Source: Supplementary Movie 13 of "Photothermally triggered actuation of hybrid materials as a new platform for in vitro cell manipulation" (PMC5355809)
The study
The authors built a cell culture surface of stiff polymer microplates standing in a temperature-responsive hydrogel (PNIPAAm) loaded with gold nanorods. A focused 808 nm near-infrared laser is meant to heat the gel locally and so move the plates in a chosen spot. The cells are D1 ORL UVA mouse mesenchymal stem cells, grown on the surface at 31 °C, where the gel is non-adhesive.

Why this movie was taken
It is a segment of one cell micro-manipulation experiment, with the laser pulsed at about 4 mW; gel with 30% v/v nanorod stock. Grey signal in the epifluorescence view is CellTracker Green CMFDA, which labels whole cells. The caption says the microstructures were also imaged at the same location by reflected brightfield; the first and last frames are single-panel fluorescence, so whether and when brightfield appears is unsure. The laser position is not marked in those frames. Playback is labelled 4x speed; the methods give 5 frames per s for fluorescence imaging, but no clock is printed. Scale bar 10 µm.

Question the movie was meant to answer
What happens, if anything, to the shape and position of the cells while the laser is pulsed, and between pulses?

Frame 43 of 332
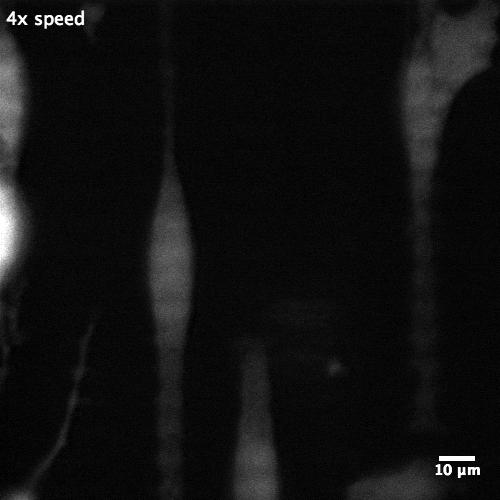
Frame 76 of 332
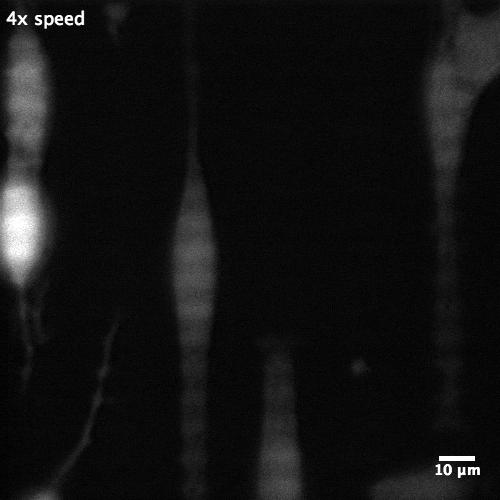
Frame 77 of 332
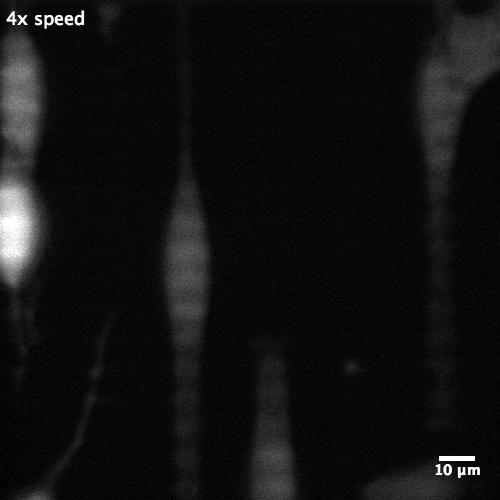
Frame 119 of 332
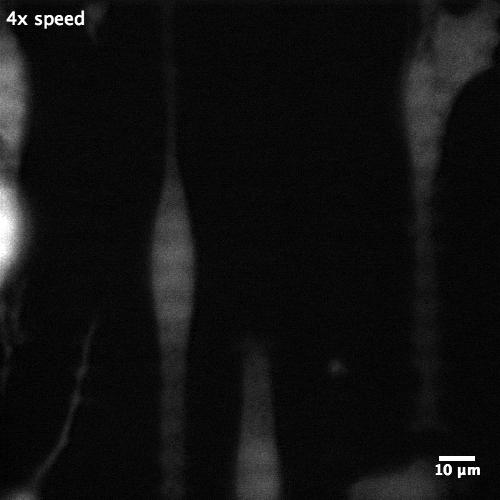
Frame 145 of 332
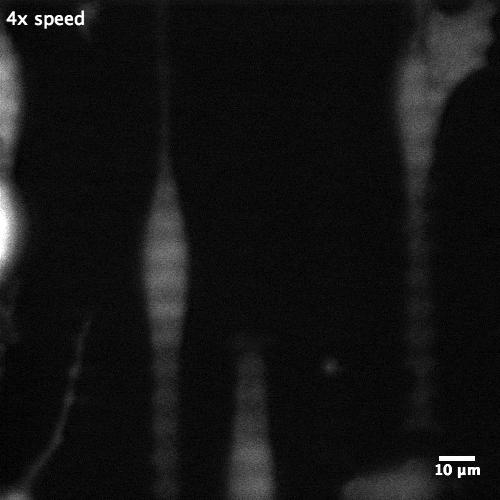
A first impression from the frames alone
Band loss during a pulse resembles a change in height: the cell or plates may move vertically as well as sideways. Seen: during pulses the central body loses its cross-bands but keeps a smooth, crisp outline, and the short tail becomes a slim point without its flared tip. At 206-207, when the focus probably moved above the plates, all the cells look similar: bandless bodies, crisp outlines and a pointed short tail. Established: PNIPAAm loses volume on collapse, so gel height can change as well as lateral position. Inference: the cell-substrate interface near the spot may rise or sink relative to focus, and the cell may be unsupported between plates for a moment. Thermal lensing is the main rival, but bands return gradually after the laser signal ends, which argues against heat alone. This vertical component could be larger than the 0.3-0.8 µm lateral bend.

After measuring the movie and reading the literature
Laser pulses may lower cells slightly
In every laser pulse the stripes on nearby cells fade and return, and in most but not all cells checked the edge sharpness also changes as if the cell had sunk a little, an effect the authors already draw and mention but did not measure.

What could not be tested comes first: no depth was imaged and no calibrated focus series exists, so a height change is inferred, never seen.

What is seen is firm. In 7 of 7 pulses the central cell body loses its cross-bands and regains them. On/off amplitude is 0.23-0.46 in the body and 0.09-0.48 in its tail over pulses 1-5, against 0.98-1.07 in settled sham windows, with nearly constant mean brightness. Loss takes 1-3 frames and recovery about 5-15.

The most useful clue is edge sharpness. The body's left edge sharpens in 7/7 pulses and its right edge in 6/7, while the thin tail blurs in 7/7 on the left and 5/7 on the right. A focal plane sitting higher in the cell would do this; one uniform blur would not. Movie 10 agrees for thin tails (4/4) and the left body (2/2); its right body is mixed. Movie 14 disagrees: its tail became sharper during the one pulse measured, and its body did not change. That tail overlaps the laser glow, but I lower the probability. In Movie 11 one cell's adhesion spots fade while a crisp vacuolated layer appears; the neighbour fades much less. Frames 206-207 match the pulse state in band contrast, but disagree with each other on tail sharpness.

The cause is open. Downward motion of tips and cell underside is my leading reading (0.45 as main cause). A refractive-index change of the contracting gel, which the authors report, is the main rival. Slow recovery argues against heat alone, but index and volume recover together. Sideways bending contributes near the spot, where plates move 1.7-2.5 µm. Simple geometry predicts about 0.2 µm of drop there, so a vertical part larger than the sideways part is unsupported.

The idea is the authors' own. Supplementary page 30 says slight downward motion of the bending tips changes the cell's appearance, and Figure 1 draws lowered tips, a lowered cell edge and a sunken gel surface. Their plots cover sideways motion only.

New here are only measurements, including reach: 14-29% band loss in one far cell at 50-62 µm in two mapped pulses. The supplement says neighbours are unaffected, and a far cell in Movie 10 indeed showed no loss, so I make no general claim. The far cell's slight edge changes also allow a small field-wide focus effect. The finding is real but already in the paper, and scores low.

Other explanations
1. Refractive-index change of the contracting gel alters plate/gel contrast under the cell. For: the paper states the index changes on contraction; brightness is conserved; loss reaches rows whose plates barely move; recovery would follow gel volume too. Against: does not readily explain opposite edge changes or Movie 11's new layer. ~30% as main cause. Test needed, not available: fixed beads in a gel with changing index but no height change.
2. Plate bending, tilt or axial smearing alone. For: plates move 1.7-2.5 µm near the spot; short-cell bands shift 5-7 px. Against: bands also fade in tail rows shifted -1 to 0 px and in the far cell shifted 0. ~15%.
3. Thermal lens in water. Against: recovery takes many frames, heat milliseconds. ~5%.
4. Operator focus change. Present in brightfield, where whole-field sharpness rises in one pulse and falls in the other, so brightfield neither supports nor excludes height change. Against for fluorescence: locked to 7/7 pulses and falling with distance. ~5%.
5. Bleaching, glare, display scaling: rejected.

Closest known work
PMC5355809 (source, opened): same system; states and draws downward tip motion as a cause of changed cell appearance. Left as new: only the measurements (band loss in 7/7 pulses, its distance profile, the edge split). PMC10498418 (passages opened): near-infrared nanorod actuators in a cell-bearing gel, up to 5 µm deformation; no plates, no height analysis found with my search words. PMC12783973 (one passage opened): photothermal microgels with stem cells, nanoprobe displacement measured at 63x; no plate-supported cells, no height analysis found with my words. PMC9469642 (opening only): correction to a related microgel paper.

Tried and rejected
Bleaching, glare, scaling: mean brightness stable, settled shams ~1. Stage motion: registered on the far cell. One uniform blur: contradicted in this movie and Movie 10, but Movie 14 does not show the opposite edge change. Brightfield sharpness as height readout: whole-field and opposite between two pulses, unusable. Isolated dot: dims 6-14%, width +3-6%, moves ~0.2-1.1 px, weak. Far cell edges also change slightly (body 5.5-5.7 from 5.9, tail blurrier), so a small field-wide focus component is possible. Frames 205-207 and 282-284 as focus calibration: moving stage, unknown depth. Movie 1 (nanorod-free) not opened.

